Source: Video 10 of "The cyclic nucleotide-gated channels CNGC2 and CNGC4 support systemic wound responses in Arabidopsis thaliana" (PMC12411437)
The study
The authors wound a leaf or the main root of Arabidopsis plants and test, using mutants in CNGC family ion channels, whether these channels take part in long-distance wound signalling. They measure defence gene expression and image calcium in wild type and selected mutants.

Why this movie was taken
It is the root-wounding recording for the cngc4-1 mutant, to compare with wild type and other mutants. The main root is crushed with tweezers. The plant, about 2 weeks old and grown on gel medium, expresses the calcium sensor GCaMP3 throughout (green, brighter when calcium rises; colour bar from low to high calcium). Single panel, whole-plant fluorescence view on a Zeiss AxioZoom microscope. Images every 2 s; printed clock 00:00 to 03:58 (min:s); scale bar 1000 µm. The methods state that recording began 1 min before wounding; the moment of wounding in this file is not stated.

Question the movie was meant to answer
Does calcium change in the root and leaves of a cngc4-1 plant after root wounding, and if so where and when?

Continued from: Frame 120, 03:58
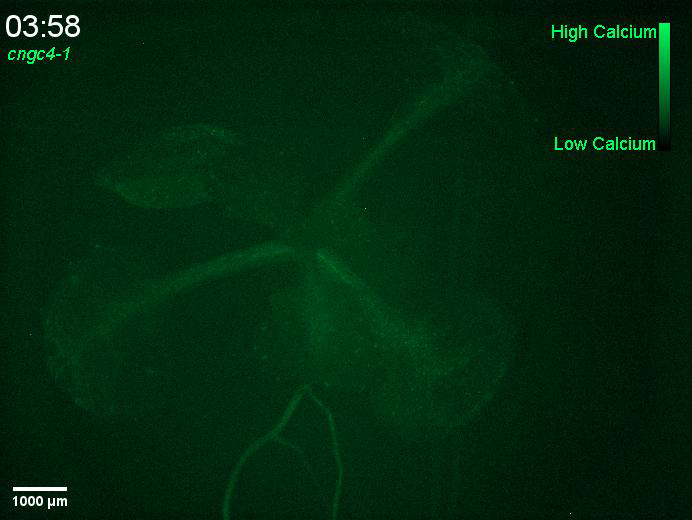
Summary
The plant's cells hold cytosolic calcium low, and wounding lets it in, probably through channels opened by glutamate or pressure change carried in the xylem. GCaMP3 stayed dim until about 01:04, when a root moved, probably as the tweezers reached it. The signal climbed the branched root, whose upper part peaked at about 01:24; petiole bases followed from 01:20 and leaf veins by 01:28. It ran along petioles and midribs at roughly 0.2 mm/s and reached leaf margins by about 01:46. A second, far slower spread then widened the bands around veins to about 0.2 mm and enlarged patches in the older leaf at about 3 µm/s, but most blade tissue stayed dim.

Pumps and exchangers then probably cleared the calcium, out of step between organs. The branched root lost over half its rise by 01:40 and the small meshed leaf stayed raised for about 25 s, while the larger leaves peaked at about 02:00–02:10 and the older leaf at about 02:20–02:36. Blades were near rest by 03:58. Petioles and midribs were not: they stayed at two to four times their pre-wound level.

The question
Yes: calcium changes in both roots and leaves of this cngc4-1 plant. The dim baseline (00:00), bright roots and petiole bases (01:28), lit vein networks in most leaves (01:52), the older leaf's late patches (02:28) and near-recovery of blades (03:58) show where and when. The root signal rose about three- to fourfold and fell back with the roots in place, so it is not only focus, but movement obscures its start and the crush is not seen. The paper's wild-type root-wounding movie shows the same sequence, with petioles lighting about 14–16 s after the root moves in both. One plant each, with unknown crush distances and brightness settings that may differ, cannot show whether speed or size is altered, and the movie does not show that cngc4-1 abolishes CNGC4 function.

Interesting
First, petiole signal begins as narrow strands at 01:28, broadens, and persists; in the distant leaf's upper petiole it dips at 01:52 and rises again to more than four times pre-wound by 02:40. Calcium may rise slowly in cells around the vein after the vascular pulse. Confidence is moderate, because summed signal, which is little affected by blur, also rises, and petioles stay raised in the wild-type movie too. A ratiometric sensor and optical sections would test it.

Second, the older leaf, probably a cotyledon, responds late in separate patches that then hollow out, as a slow wave would when the first cells recover first. In the wild-type movie two smooth blades, also probably cotyledons, show no clear vein response, so weak delivery to the oldest organs need not depend on CNGC4. I am confident of the delay, less so of its cause. Tracing xylem with dye and numbering leaves in many plants would test this.

Third, in the streaked leaf, marginal stretches lit before their connecting veins, and the bands then widened slowly. Xylem may deliver the stimulus from several ends and let it leak into flanking cells, as proposed for slow waves leaving veins in other work (PMC9586480). Confidence is moderate. Faster, higher-magnification imaging with a glutamate sensor, and calcium imaging in glutamate receptor-like mutants, could distinguish this from cell-to-cell relay.

